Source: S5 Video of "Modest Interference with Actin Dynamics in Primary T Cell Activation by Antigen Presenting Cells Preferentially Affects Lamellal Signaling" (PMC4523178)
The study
The authors film primary mouse CD4+ T cells (5C.C7 TCR transgenic) meeting CH27 B cell lymphoma antigen presenting cells (APCs) loaded with 10 µM MCC agonist peptide. They mildly disturb actin with a low drug dose and ask where fluorescently tagged signaling proteins go in the T cell.

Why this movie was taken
It is one of a series, each with a different tagged sensor. Here the T cell expresses Vav1-GFP, a signaling protein, and is treated with 40 nM Jasplakinolide, an actin-stabilizing drug. Live imaging at 37°C, one time point every 20 s, 21 frames, no printed clock. The caption describes DIC on top and, below, a top-down maximum projection of the 3D GFP signal (21 planes, 1 µm apart) in false color, blue low to red high. The frames seen for this file show only a grayscale DIC-like view, so the fluorescence panel may be missing. Scale not given for the movie.

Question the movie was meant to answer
When a drug-treated T cell meets an APC, how do the cells interact, and where, if anywhere, does Vav1-GFP accumulate over time?

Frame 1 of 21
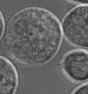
The system is a helper T cell meeting an antigen presenting cell. CH27 B cells display MCC peptide on MHC class II, and the 5C.C7 T cell reads it with its receptor. From other work, receptor engagement drives kinase signaling through LAT and SLP-76, and Vav1 gathers with SLP-76 at receptor contacts. Vav proteins are needed for the actin assembly that spreads the T cell over the APC; Vav1 can activate Rac and other Rho-family GTPases, but T cells with exchange-dead Vav1 still spread, so it probably also acts as a linker [PMC2719804]. That actin must keep turning over. Jasplakinolide stabilizes filaments, and at 40 nM the disturbance should be mild, so the experiment asks whether the T cell can still couple and concentrate Vav1 at the interface.

For now the cells look resting. The large, round, granular cell is probably a CH27 cell, and the much smaller, compact cell beside it is probably the T cell, though size is the only guide without the GFP view. The small cell is separated from the large one by a narrow gap of medium and has no flattened interface with it. A fine projection juts from its edge into open medium, possibly a membrane protrusion probing its surroundings. The large cell touches another big neighbor only at a narrow point, without spreading. Vav1 location cannot be judged from this transmitted-light view.

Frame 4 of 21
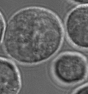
The small, presumed T cell has come up beside the large presumed APC but has not visibly coupled to it. It first shifts slightly away, then over the last 40 s moves about half its own diameter inward, until the two rims nearly meet. It stays compact and rounded, with no broad leading edge, trailing tail or flattened interface. The motion could therefore be slow crawling or passive drift, though the larger neighbors move much less. If it is crawling, enough actin turnover survives the mild Jasplakinolide treatment to support motility, but this view cannot settle that.

The fine projection is gone within 20 s, probably retracted or out of focus, which fits transient probing more than a stable tether. The large cell's point contact with its big neighbor has also opened, so that touch was not firm adhesion. Known T cell coupling spreads the T cell over the APC, and that has not begun here, so there is no sign yet of the interface where Vav1 would be expected to gather.

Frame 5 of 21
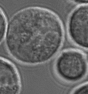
The presumed T cell now looks polarized, and it may be making its first touch with the presumed APC. Its body hardly gains on the APC in these 20 s: it shifts by about a tenth of its diameter, but the large cells shift with it and the distance between the two cell centers stays the same. What changes is its shape. The side facing the angle between the two large cells develops a broad cap with a sharp shoulder beside the central large cell, while the rest of the body rounds up. The rims merge at that shoulder, though overlapping optical halos could hide a remaining gap.

The cap is probably an actin-driven protrusion, which would mean enough filament turnover survives the mild Jasplakinolide dose to push membrane outward. A tilt or focus shift of the cell could also produce it, but the shared drift would not. Because the cap points between two large cells, it does not yet show which one the T cell will engage.

No wide, flattened interface has formed, so this is at most initial contact. Stable coupling and Vav1 recruitment remain undemonstrated.

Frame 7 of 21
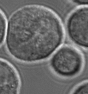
The presumed T cell has now coupled to the presumed APC, the first convincing interface in this movie. For 20 s it stays nearly in place with separate rims. In the next 20 s it moves inward by about a quarter of its diameter, and the two edges flatten into a straight boundary about two thirds of the T cell's width. The APC's convex edge flattens too, which points to adhesion and mutual deformation rather than overlapping halos. The T cell probably spread by actin-driven protrusion, with integrin LFA-1 binding ICAM-1, as in other T cell couples; if so, 40 nM Jasplakinolide leaves enough actin turnover.

Its other shoulder lies so close to a second large cell that their rims merge, but no flat boundary forms there. In other work on untreated 5C.C7 cells, Vav1 spreads through a deep, transient lamella behind the whole interface soon after coupling [PMC4523204], but this view cannot show it.

The APC meanwhile has a long, straight contact with a different large cell on its far side. Flattening alone therefore does not prove antigen recognition.

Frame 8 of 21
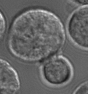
The T cell keeps hold of the presumed APC and appears to be building a broader, more active interface. In 20 s its body shifts nearly half its diameter around the APC's surface and out of the notch beside the other large cell, yet the pair stays joined. The contact now spans most of the T cell's width. Its smooth edge has given way to small irregular lobes against the APC, with thin flanges at both margins, while the free side stays round. These are probably actin-driven lamellae spreading over the APC, suggesting that filament turnover survives the mild Jasplakinolide dose. A focus change has altered every rim, so some of this widening may be optical.

The APC has meanwhile separated from its large neighbor, so that contact was easily broken, whereas the T cell's persisted through a larger displacement. This favors specific adhesion, without proving receptor signaling. In other work Vav1 gathers at such a spreading interface within the first minute or so, but its location remains unseen here.

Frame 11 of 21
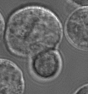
The T cell completes its spreading and then rounds up in a shallow pocket of the APC, so the couple is tightening. In the first 20 s the interface widens to the T cell's full width, and the body behind it tapers as membrane and cytoplasm are drawn toward the contact. The centers of the two cells end up closer by roughly a quarter of the T cell's diameter, and most of that approach also falls in the first step. The width then holds while the body rounds up and the boundary bows into the APC, which is indented.

The contact stays wide at three successive time points, so this spreading is not just a focus effect. Actin-driven protrusion probably did the fast part, with integrin adhesion holding the result. If so, Jasplakinolide at this dose leaves enough actin turnover for a full interface to form. The pocket could reflect T cell pushing or simply a soft APC wrapping a stiffer cell.

In other work on untreated cells Vav1 is still commonly interface-enriched at this stage, within the first three minutes of coupling [PMC4523204]; here it remains unseen.

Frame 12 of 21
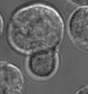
The T cell is still remodeling and relocating its interface rather than sitting passively in the pocket. In 20 s its rounded shoulder on one side of the contact gives way to a straight flank that runs up to the APC, so the body turns from nearly spherical to a U shape with its flat end against the partner. The boundary becomes flatter and patchy, with a dark wedge at that margin reaching a short way along the APC's edge. This is probably a peripheral lamella or ruffle, driven by actin that still turns over under mild Jasplakinolide, though overlap or a focus change could contribute.

The couple also rearranges as a unit: relative to the APC, the T cell shifts by about a quarter of its diameter around the surface, the two cells moving in opposite directions, and the contact plane rotates with them. The APC becomes more angular, so both cortices deform while adhesion holds. The pocket is already shallower, so it was not a fixed feature of the contact. Vav1 recruitment at this interface remains untested here.

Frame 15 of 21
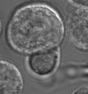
The T cell is holding a mature, full-width contact while still reshaping its edge. In the first 20 s the patchy boundary straightens into a slanted plane, and by 40 s the dark wedge along the APC has pulled back to the contact corner. That fits a transient ruffle or lamella better than steady spreading. The flank on that side then flares into a lip against the APC while the cell becomes lopsided. Actin turning over at the contact edge probably drives this, despite mild Jasplakinolide, though a focus change could exaggerate it.

The T cell's travel around the APC also ends here. It goes a little further in the first 20 s, then turns back by roughly a seventh of its diameter in the next 20 s without letting go, so the contact has not locked in one place. The APC loses its indentation and angular outline and rounds up again, so the pocket was a reversible deformation.

Another large cell comes close to the T cell's free side and then moves off without coupling. As it leaves, an elongated object, still out of focus, arrives on the opposite flank, probably another cell reaching the focal plane. This contact has lasted over two minutes. In other work on untreated cells Vav1 enrichment is strongest in the first three minutes [PMC4523204], but neither a peak nor a loss can be seen here.

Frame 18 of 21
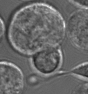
The T cell keeps its full-width contact but gives up the extra edge it had just extended. The flared lip against the APC rounds back into a shoulder within the first 20 s and does not return, and the body then shifts roughly an eighth of its diameter around the APC, further back the way it came. This suggests that the lip was a short-lived, probably actin-driven protrusion, and that adhesion outlasts it. The boundary near that shoulder is blurred by the end, so the T cell may be tucking under the APC there, or the cells may simply overlap. Coarser texture in the T cell could reflect organelle movement toward a signaling contact, but a focus shift is as likely.

The elongated object comes into focus as a second compact, dark cell, probably another T cell, that already has a long thin process with a bead along it. The process runs close past the coupled T cell's free side toward a rounded bleb, which is probably its tip. Bead and cell body advance together by over a third of a T cell diameter in 40 s and then stop. The process leads that movement, so it need not be a trailing tail; a forward protrusion or passive drift is as possible. It causes no visible detachment.

Contact persists for nearly four minutes, while Vav1 remains unseen.

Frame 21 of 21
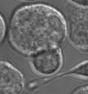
The T cell ends the movie still coupled, having held its APC for more than four and a half minutes while the contact kept changing shape. The boundary first bows into the APC, then flattens, and by the last frame is patchy, with a dark wedge at one margin and a small bead of membrane at the other. Edge ruffling probably continues on actin that still turns over under mild Jasplakinolide, though overlap and focus shifts contribute. The T cell has stopped traveling, however: its place on the APC barely changes over this last minute. The APC becomes angular again, and a rounded, vacuole-like compartment comes into view away from the contact. A nearby large cell also flattens without touching a T cell, so APC deformation need not be T cell-driven.

The second cell stays parked, and its process passes the T cell with a narrow gap on its way to the bleb. The T cell shows no pull from it, so a tether between the two cells looks unlikely.

Stable coupling is therefore shown; Vav1 accumulation remains unanswered without the GFP view.

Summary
A helper T cell reads MCC peptide on an APC through its receptor. From other work, this signaling recruits Vav1, and Vav proteins are needed for the actin assembly that spreads the T cell over its partner, partly as linkers and not only as Rac activators [PMC2719804]. Here the small, presumed T cell starts separate and compact (0 s), and by 80 s it lies close to the large presumed APC with a broad cap toward the angle between it and a second large cell. A convincing flattened interface with the APC appears by 120 s. The T cell then shifts around the APC without letting go (140 s) and widens the contact to its full width by 160 s; at 200 s the APC is indented. It keeps traveling around the APC until 240 s, goes partway back, and stays put from about 320 s. Meanwhile the edges keep remodeling: the indentation relaxes and a lip flares by 280 s, the lip is gone by 300 s, and the boundary is patchy at 400 s. Continued actin turnover under mild Jasplakinolide probably drives the spreading and ruffling, with integrin adhesion holding the pair. Neither actin nor adhesion molecules were seen directly.

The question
The movie answers the question partly. For cell interaction the answer is fairly clear: the presumed drug-treated T cell couples to an APC, spreads to a full-width interface and stays attached for at least 280 s, while continuing to change shape. Frame 5 shows close approach, frame 7 the first firm interface, frame 9 the full-width contact, and frames 15 and 21 its persistence with remodeling. For Vav1-GFP there is no answer: without the fluorescence view, neither accumulation, its position nor its timing can be judged, and the interface alone cannot stand in for it. In untreated 5C.C7 couples Vav1 accumulates in a deep, transient lamella, mostly within three minutes of coupling [PMC4523204], so frames 7 to 16 are where a drug effect should be sought in the GFP data. One couple without an untreated control also cannot show whether Jasplakinolide altered coupling.

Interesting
1. The T cell slides around the APC while attached, through about 50 degrees of the APC's circumference between frames 7 and 13, then returns by about 15 degrees by frame 17 and holds. Adhesions may form and release as the contact matures. I am confident of the movement and its reversal, but not that the T cell drives it; rotation of the APC could contribute. Tracking contact position with LFA-1 and F-actin reporters, with and without drug or peptide, would test this.

2. A second compact cell, probably a T cell, arrives from out of focus (frames 14 and 15) with a long process already formed, which runs past the couple to a bleb-like tip (frames 16 to 21). It could be a forward protrusion, a stretched uropod or a membrane tether. The process led the cell's brief advance, which weakens the idea of a trailing tail from impaired rear retraction. I am sure of the process, unsure of its cause. Membrane and myosin labels and a drug dose series would help.

3. The APC shows a dark oblique band in frames 10 and 11 and an oval compartment in frame 21. The band might be a metaphase plate in a rounded mitotic cell, but it is gone by frame 12, so passing cytoplasmic texture or a focus effect is more likely; the oval could be a vacuole or nuclear lobe. Confidence is low. DNA and endosome dyes would distinguish these.

